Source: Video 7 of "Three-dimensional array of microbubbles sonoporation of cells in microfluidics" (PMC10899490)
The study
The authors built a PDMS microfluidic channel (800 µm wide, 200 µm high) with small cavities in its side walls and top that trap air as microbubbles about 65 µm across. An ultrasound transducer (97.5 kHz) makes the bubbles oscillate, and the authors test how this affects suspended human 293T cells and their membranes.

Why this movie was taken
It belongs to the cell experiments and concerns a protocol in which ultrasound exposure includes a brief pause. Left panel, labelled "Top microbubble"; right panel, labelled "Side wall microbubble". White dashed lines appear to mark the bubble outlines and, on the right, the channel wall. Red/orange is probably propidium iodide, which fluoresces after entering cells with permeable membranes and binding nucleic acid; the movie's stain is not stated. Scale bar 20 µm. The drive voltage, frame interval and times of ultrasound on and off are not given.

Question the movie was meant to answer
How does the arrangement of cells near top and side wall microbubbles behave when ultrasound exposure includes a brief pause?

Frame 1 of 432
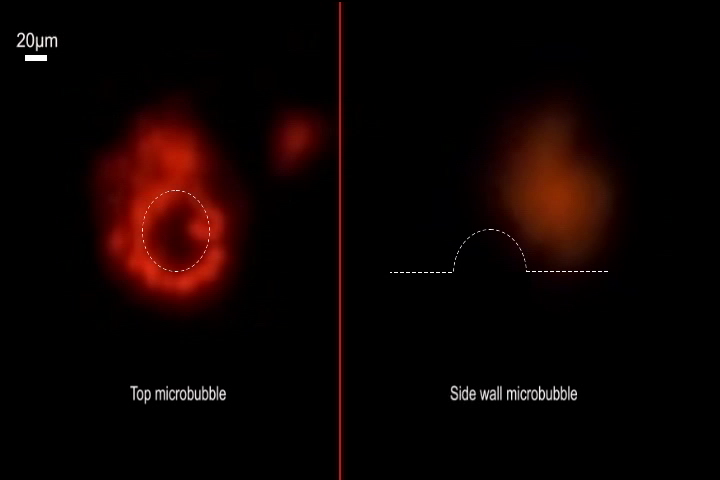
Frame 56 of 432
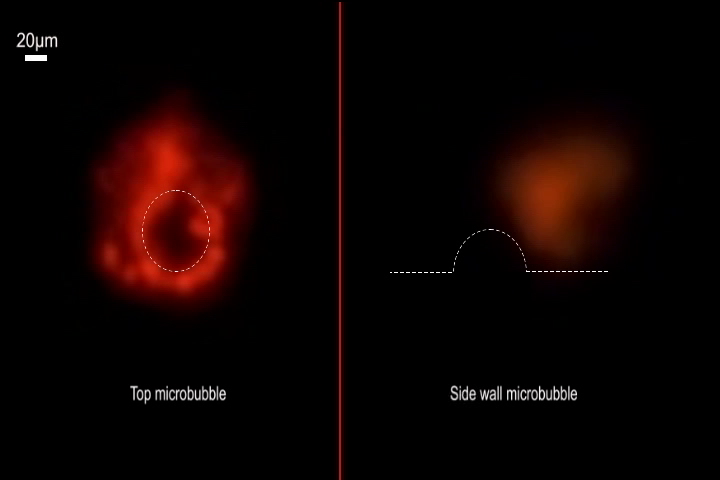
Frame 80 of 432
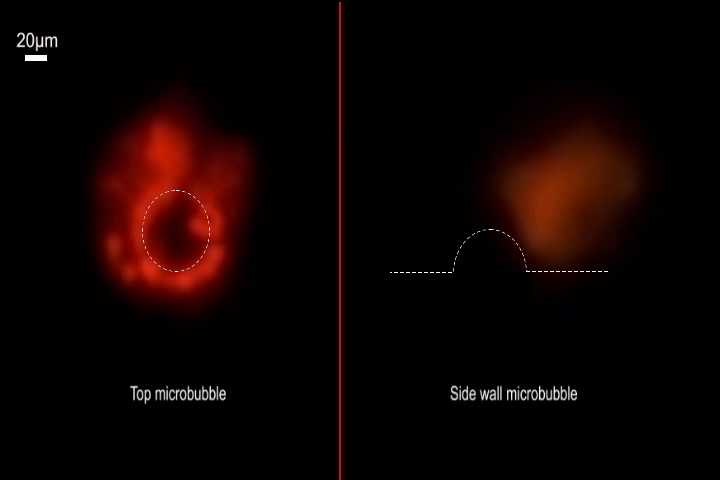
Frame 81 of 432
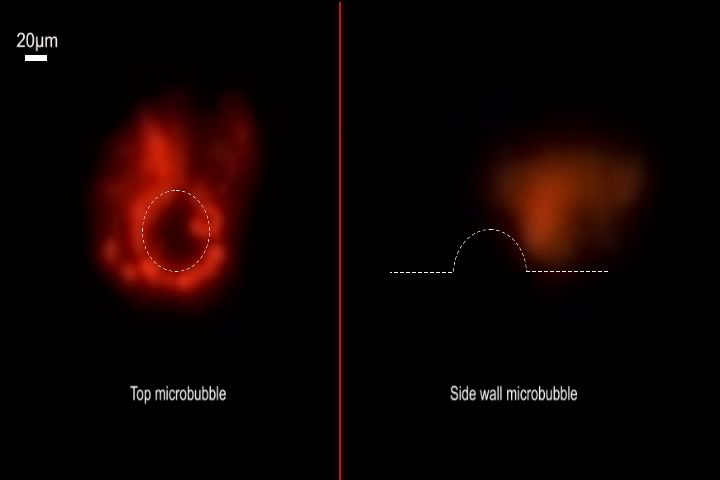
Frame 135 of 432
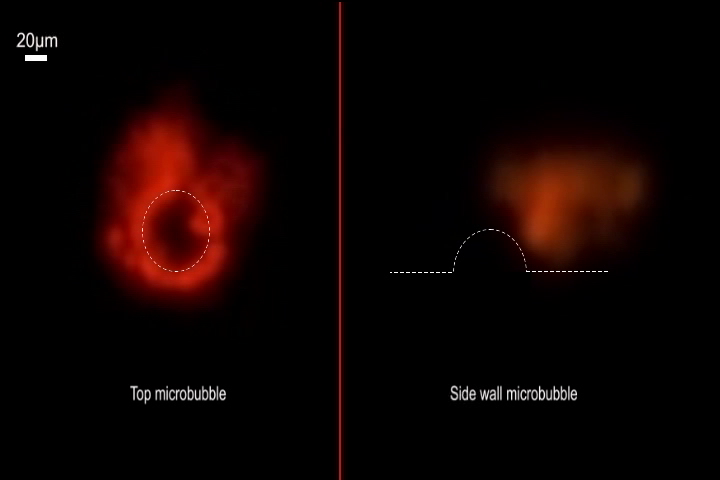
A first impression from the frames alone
Incoming and later straying clumps occupy nearly the same spot about 70-75 µm from the rim. Frames: the separate clump at frames 13-25 slows at a place on one flank before being captured. At 340-358 a clump leaves the limb on that flank, and its bright tip at 358 lies almost where the first one stalled. The limb's bright tip at 286-296 points toward the same region from closer in. Established: streaming fields around oscillating bubbles can contain stagnation points and vortex centres. Inference: a fixed weak-flow point or force-balance point may exist there and act as a waiting position. It would also explain why smooth attraction did not draw the first clump straight in.

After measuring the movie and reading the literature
Two cell clumps briefly reach one spot
One clump of cells drifting toward an ultrasound-driven bubble slowed briefly at a spot that the tip of another clump brushed once, much later, but the second did not wait there, and a neighbouring spot was also visited twice.

A bubble shaken by ultrasound stirs the liquid and pulls cells in. The first reader saw one clump pause before capture and a later clump reach almost the same place, and proposed a fixed resting point. The deciding tests, a tracer-bead map of the flow and repeated arrivals, cannot be run on this movie.

Slowing was seen in 1 of 2 visits. The incoming clump moves about 7 um per distinct image, then 6.3, 3.6 and 1.3 um, then 9.5 um as it is captured. Its slowest point is about 107 um from the bubble centre, some 74 um outside the rim. Only 120 of the 432 frames are distinct, so the pause is two or three images long. It travels almost straight in, bearing 29-32 degrees. It grows smaller and brighter, as a clump turning or moving in depth might, although the brightening starts before the slowing.

The second visit is a touch. The clump at 341-345 lies 23-24 um away and is lost. A new finger then grows, passes 10, 6 and 4 um from the spot at 356, 359 and 362, and retracts. The tip at 287-297 stays at least 17 um away.

Control spots weaken the claim. The proposed spot has 2 visits; so has a spot at the same radius at 50 degrees, and one 9 um further out. Closer in there are up to 5. Bearings of 0-20 degrees have none, so one flank is preferred, though no single point is. Random excursions within the limb's reach give such a match with probability 0.18-0.47; a wider sector gives 0.06-0.18, which counts for the reader.

The visits fall in different cluster forms: broad or nearly so at 1-30, compact at 340-360. Both panels jump when the form changes at 339 and 360. Whether that is drive, pause or an edit cut is unknown; the ring's lower edge does not follow the sharpness change.

The source paper describes attraction, dispersal in the pause and reassembly. Its figures and simulations show radial and looping paths, with no resting point marked. The nearest earlier paper opened, PMC6724477, maps two closed vortices beside an oscillating bubble and traps cells at its surface.

Ordinary capture with a chance overlap fits best, about 75%. Cause of the slowdown is untested. A fixed resting point by this one bubble remains possible at about 4-5%.

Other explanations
The percentages for (2) and (3) are contributions that overlap with the best explanation.
(1) Fixed stagnation or force-balance point: about 5%. For: slowdown, 4-6 um match, preferred flank. Against: slowing in 1 of 2 visits only, the control spots, 287-297 and 341-349 tips 17-37 um away, changed cluster form.
(2) Contact or hydrodynamic interaction with the limb, from which the later finger also grows: about 25%. For: a bridge on the same bearing strengthens from 21 to 28 (gap signal 9 at 17, 22-23 at 21-25, 51 at 28). Against: the limb's 50-level edge stays near 59-62 um until 25, when the clump is at 107 um.
(3) Motion along the viewing axis on a three-dimensional loop, or tumbling: about 30% as cause of the slowdown. For: clump shrinks and brightens; simulated paths around the top bubble loop in depth. Against: brightening begins before slowing; no depth data; simulation uses 2 um beads, not clumps.
(4) Uneven source timing: about 10%. For: recording interval unknown. Against: updates are regular, and the rest of the cluster keeps changing as much (4.1, 3.9, 4.2 grey levels at updates 16, 20, 24 against 2.5-3.7 before).

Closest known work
Nearest opened: PMC6724477 (passages). Same: a wall-trapped oscillating bubble, two closed vortices by PIV, cells following streamlines and trapped by drag plus secondary radiation force. Differs: sidewall bubbles; no outer waiting spot in the passages read.
PMC11232117 (passages). Same: large particles held in streaming loops, freed by a pause in excitation. Differs: held near the bubble surface, not about 75 um away.
PMC8295982 (passages). Same: radiation force attracts, vortex rotates cells. Differs: embedded bubble, no outer waiting spot in the passages read.
PMC10899490 (source, opened): same capture and dispersal; no waiting spot.
Search listings only, not opened: PMC10724404, PMC13594964.
Left as new: only that one clump slowed once about 75 um out, in one movie.

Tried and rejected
Peak search over 120 images: 41 right-flank peaks beyond 70 um. Control spots at other bearings and radii: the spot is not unique. Limb contact by radial profile: weak bridge only. Drive on/off from sharpness: not established, since the ring bottom does not follow it. An automatic search for strays in S6 was swamped by the dashed outline, so S6 was judged by eye. Chance estimates depend on the chosen sector, so both are given. Literature searches found no direct match. Tracer-bead map and replicate clusters: not available.

